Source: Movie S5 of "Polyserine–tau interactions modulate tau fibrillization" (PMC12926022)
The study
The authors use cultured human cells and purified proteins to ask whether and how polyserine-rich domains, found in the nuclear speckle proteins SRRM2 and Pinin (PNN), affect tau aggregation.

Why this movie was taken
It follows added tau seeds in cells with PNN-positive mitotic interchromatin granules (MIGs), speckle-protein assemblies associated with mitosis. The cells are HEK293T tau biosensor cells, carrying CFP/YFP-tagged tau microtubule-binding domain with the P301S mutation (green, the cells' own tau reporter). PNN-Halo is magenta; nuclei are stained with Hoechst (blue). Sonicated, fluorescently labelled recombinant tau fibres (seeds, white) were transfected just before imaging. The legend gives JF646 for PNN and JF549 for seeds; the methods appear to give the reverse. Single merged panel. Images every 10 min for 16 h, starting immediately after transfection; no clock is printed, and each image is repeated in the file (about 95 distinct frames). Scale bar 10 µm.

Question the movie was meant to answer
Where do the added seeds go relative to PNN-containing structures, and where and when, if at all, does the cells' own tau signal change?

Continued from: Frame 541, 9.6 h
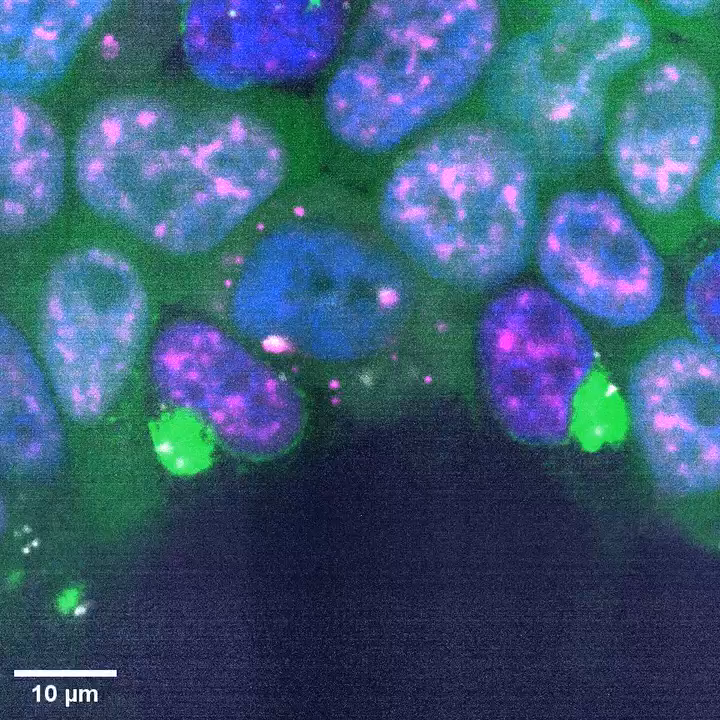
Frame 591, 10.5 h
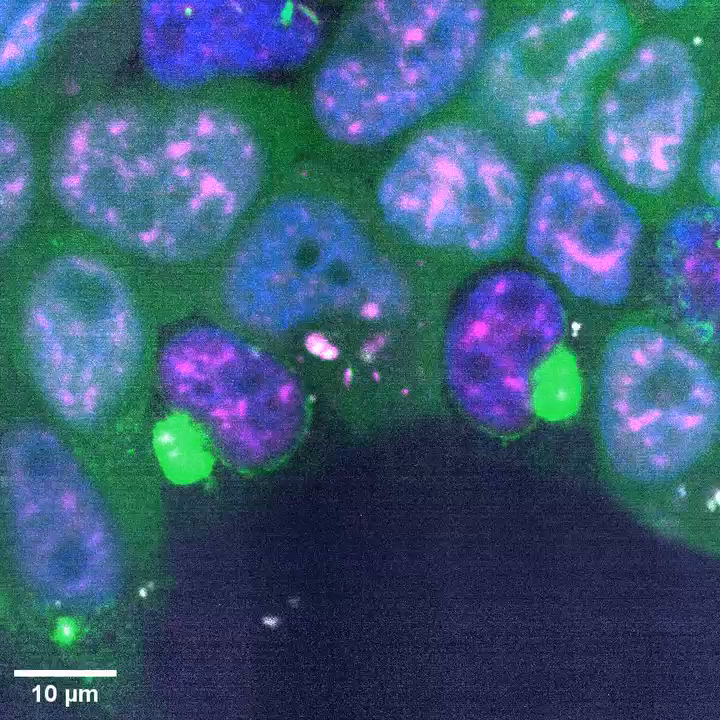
The cell that left mitosis is rebuilding its nucleus, gathering its leftover MIGs and perhaps starting to convert tau. Sharp nucleolar gaps and faint PNN spots appear in the nucleus by 10.3-10.5 h, so reimport has probably begun, while the scattered small granules become fewer, by reimport, fusion or defocus. The large seed-PNN body and its neighbours draw together below the nucleus, possibly by transport toward the centrosome. The granule that overlay the nucleus ends at its lower edge, so it was probably not trapped inside. A small reporter-bright rod lies within about 1 µm of one small PNN granule from 10.1 to 10.5 h, which may be an early aggregate; the large seed-bearing body has no clear coat.

Elsewhere, conversion is using up soluble tau: in both marginal inclusion-bearing cells, diffuse reporter is low around and within the nuclei compared with neighbours, as expected if aggregates sequester it. The right inclusion smooths and presses further into its nucleus. Reporter rods keep moving with the upper-left nucleus. The lower-left inclusion now overlaps its seed. At the right margin, fine reporter puncta surround another interphase nucleus by 10.5 h, probably new conversion, without clear cytoplasmic PNN.

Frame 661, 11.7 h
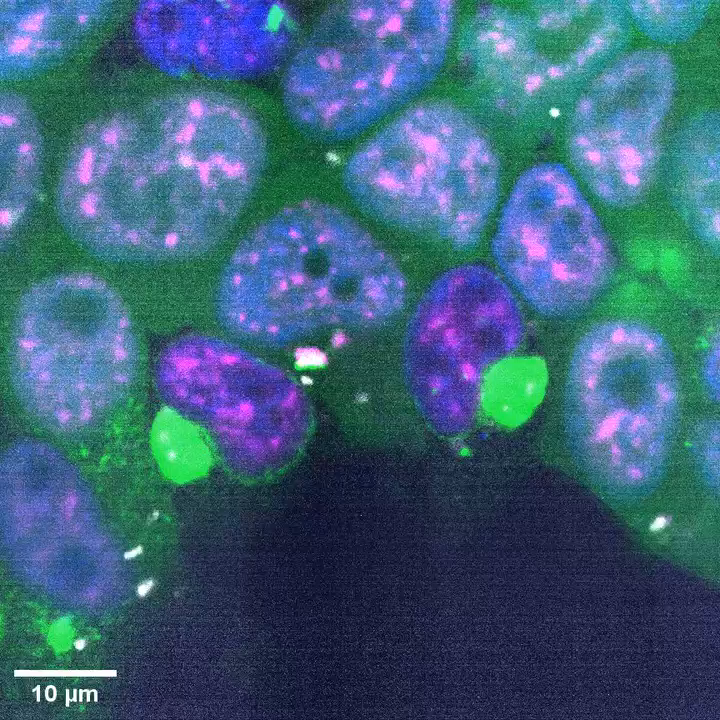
The cell that left mitosis now shows its first clear tau conversion, at the seed-PNN body retained from mitosis. A small reporter edge appears briefly at 10.7 h, returns at 11.4 h and is present in each image to 11.7 h, lying directly against seed and PNN signal. Seeded tau is probably growing there, though movement between exposures could exaggerate the layering. PNN around the body shrinks meanwhile. Many small PNN speckles refill the nucleus and most small cytoplasmic granules are lost, consistent with MIG dissolution and PNN reimport. The seed-bearing body remains, perhaps because the seeds stabilise it.

At the lower left, another cell converts without visible cytoplasmic PNN: fine puncta appear by 10.7 h and become a mesh in cytoplasm beside the left inclusion-bearing cell. This cytoplasm extends from the pale nucleus above, so it probably belongs to a different cell from the first lower-left inclusion, which persists. Seeds or fragments could have started it. The right inclusion broadens to about 7 µm and narrows its nucleus. At the right margin, the puncta give way to blurred reporter masses as the nucleus leaves view, so coalescence cannot be separated from cell movement or defocus.

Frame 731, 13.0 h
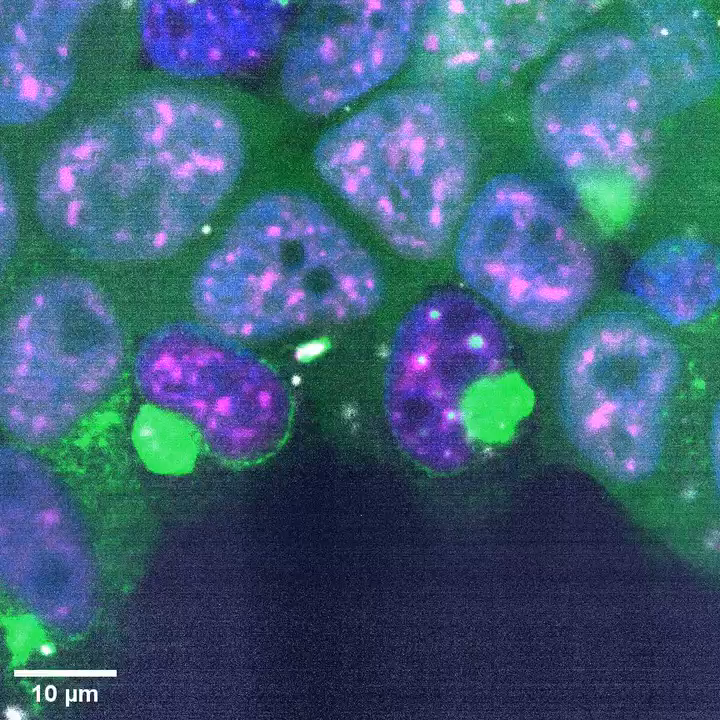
Tau conversion now seems to reach inside a nucleus. In the right inclusion-bearing cell, tiny reporter spots, faint in the nucleus since 11.7 h, sharpen from 12.4 h into at least four foci by 13.0 h. Some coincide with PNN speckles; the others have little clear PNN. Aggregates above or below the nucleus could look similar, but the foci move with it. No mitosis was seen here, and the foci carry no obvious separate seed. The rim line preceded them by about four hours; in other tau biosensor cells, cytoplasmic inclusions, then a perinuclear ring, then foci at speckles form in that order, mostly without mitosis (PMC12934672). Small tau species made in the cytoplasm may have entered, but their route is not visible.

The seed-PNN body kept from mitosis holds its reporter edge in every image and enlarges it, from about 1 µm² at 11.9-12.3 h to 4 µm² at 13.0 h, while PNN becomes hard to see. This favours templated growth over displacement between exposures. PNN may be leaving, or masked by bright reporter and seed.

Elsewhere, the left inclusion's nuclear-rim line becomes a clear arc, the lower-left mesh coarsens, and the blurred right-hand masses give way to one compact inclusion against a nucleus.

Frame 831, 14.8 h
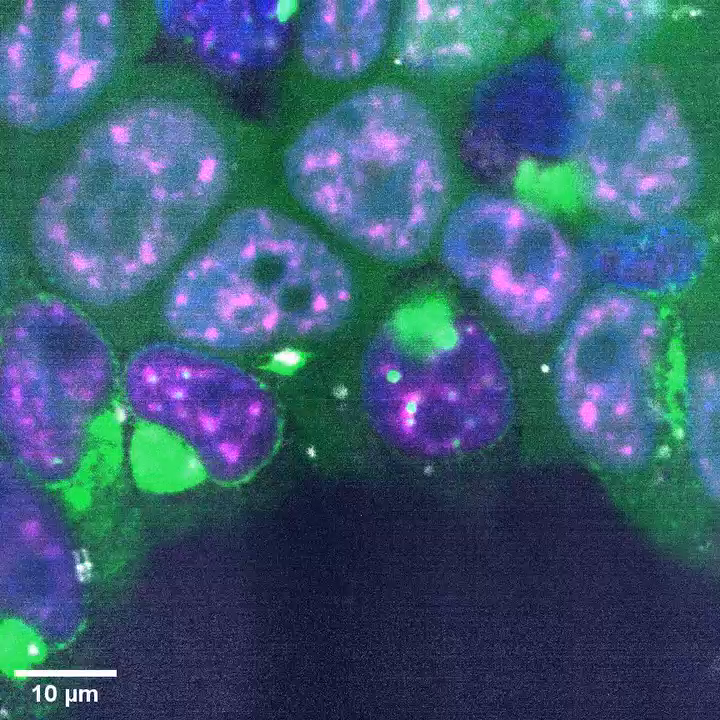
Conversion is spreading and consolidating, and the seeds carried through mitosis now make a good case for templating. The reporter coat on their body is present in every image and grows from about 4 to 8 µm², becoming a pointed inclusion about 5 µm long by 14.8 h with the seeds still inside. PNN is no longer clear there, so it was present when growth began but is not visible as growth continues.

In the right inclusion-bearing cell, nuclear foci persist as the nucleus turns and the large inclusion shifts across it between 14.2 and 14.5 h, supporting an intranuclear location. Several sit in or beside PNN speckles, one within a bright patch at 14.8 h. The left inclusion-bearing nucleus now shows tiny reporter spots at speckles too, again after its rim line.

The lower-left mesh compacts against a nucleus that loses diffuse reporter, consistent with soluble tau being consumed. A new set of puncta in the right-hand cytoplasm at 13.0-13.2 h gathers into a mesh by 13.3-13.7 h. The upper-right inclusion probably belongs to the reporter-poor nucleus entering view at 13.3-13.6 h, not the neighbour it overlapped at 13.0 h.

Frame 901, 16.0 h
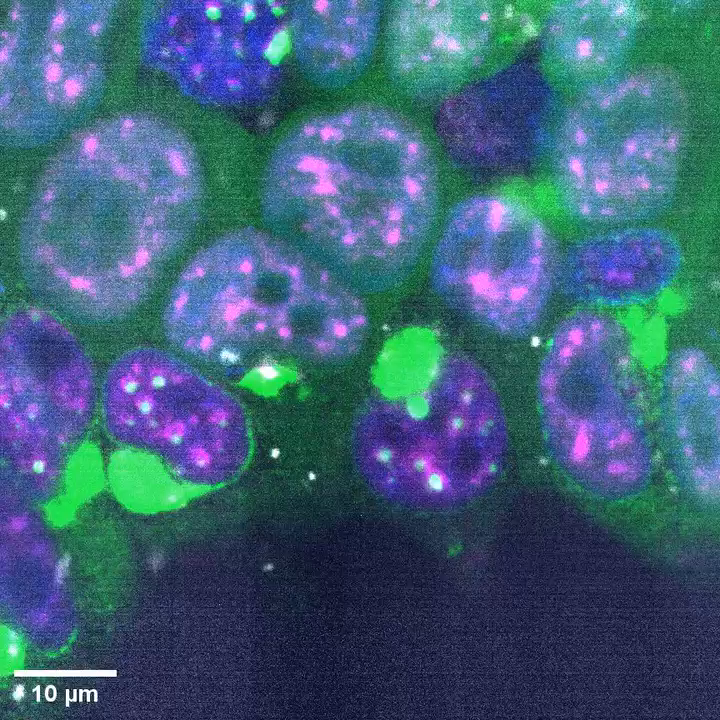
Tau conversion now reaches several nuclei. In the left inclusion-bearing cell, tiny spots at 15.0 h become at least five distinct foci by 16.0 h, and in the right one foci multiply to about eight. The brightest stays inside a PNN patch throughout, and many others touch speckles. Speckles may concentrate or favour growing tau, but some foci show little PNN. The left-edge nucleus gains a focus, and the upper-left nucleus, which carried reporter spots and rods earlier, shows several at the edge of the field by 16.0 h. All four are reporter-poor nuclei; neighbours with diffuse reporter show none, so nuclear foci probably follow cytoplasmic conversion. Thin rim lines also outline the lower-left and right-hand inclusion-bearing nuclei, which have no clear foci, as if the rim stage comes first.

The right-hand mesh compacts into a lumpy inclusion as its nucleus loses diffuse reporter, repeating the earlier sequence. The seed body carried through mitosis keeps enlarging its tau coat, to about 13 µm², with at most a trace of PNN, and its cell still has soluble reporter.

Overall, the two earliest cytoplasmic sites and the seed-bearing MIG began beside PNN, while several others converted without clear PNN, and nuclear foci later gathered at speckles.

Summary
These cells hold soluble P301S tau that a fibre end can convert, so seeds reaching the cytosol can start inclusions. Seeds settled for about 2 h before a faint reporter speck appeared beside a seed-PNN particle in a right-hand marginal interphase cell. It became clear puncta by 3.0-3.2 h, and by 7.3 h several cells held compact inclusions, some with visible seeds. Fine meshes repeatedly gathered into smooth masses, while nuclei in those cells lost diffuse reporter, as expected if aggregates consume soluble tau.

Most PNN stayed in nuclear speckles during interphase, with a few small cytoplasmic spots. Two cells entered mitosis, at about 5.3 and 7.1 h, and their PNN dispersed, then collected into probable MIGs. The first began rebuilding a nucleus by 6.6-6.8 h, the second by 9.1-9.6 h; neither visibly divided. In the second, seeds and PNN shared granules from 8.0 h. Reporter edged the largest shared body from 11.4 h and its coat grew steadily, from about 1 to 13 µm² by 16.0 h. Reporter lined one nuclear rim from 7.8 h, foci sharpened in that nucleus from 12.4 h, and four nuclei carried foci by 16.0 h.

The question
The movie answers this partly. Seeds do meet PNN: small pairs appear in interphase cytoplasm (1.6 h), and seeds share probable MIGs (8.0-10.5 h). Conversion began beside PNN at the two earliest cytoplasmic sites, within 1 µm of a seed-PNN particle in the rightmost cell (2.0-3.2 h) and against a PNN spot beneath the elongated nucleus (3.6-5.3 h). It also began on the seed-bearing MIG (11.4 h), about three hours after contact. This agrees with reports that tau aggregates grow preferentially at MIGs and cytoplasmic speckles (PMC9934293). PNN was not clear at the upper-left, lower-left and right-hand sites, and MIGs without seeds in the first mitotic cell showed no conversion. Overlapping reporter and PNN look like seed dye in this merge, so PNN could be masked. Being next to PNN does not show that it is needed; nothing here removes it.

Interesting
1. Nuclear foci follow cytoplasmic conversion. In the right-hand cell, cytoplasmic inclusion, rim line and nuclear foci come in that order, without visible mitosis or seeds in the foci. The same order is reported in other biosensor cells, with VCP implicated in making the secondary seeds (PMC12934672, a preprint). The upper-left nucleus carried a reporter spot from 7.8 h, possibly an earlier case or an overlying particle. Intranuclear position is likely, the route a guess. Separate channels, z-stacks with a lamin marker and blocked nuclear import or VCP would test it.

2. Tau lines the nuclear rim. A thin reporter line follows inclusion-bearing nuclei from 7.8 h, and at the end some have the line but no foci. Tau may assemble on the envelope or be squeezed between it and the inclusion. The line is clear, its cause unknown. Correlative electron microscopy and nuclear-pore staining could separate these.

3. Two mitoses end without visible division. The first cell stayed condensed for about 1.3 h and the second for about two hours; each then formed one large nucleus in view. Slippage is moderately likely, more so in the second; a sister out of plane remains possible. Seeds, transfection, Hoechst or light could be responsible. Tracking whole cells in z, with and without seeds and at lower light dose, and counting DNA content would test this.

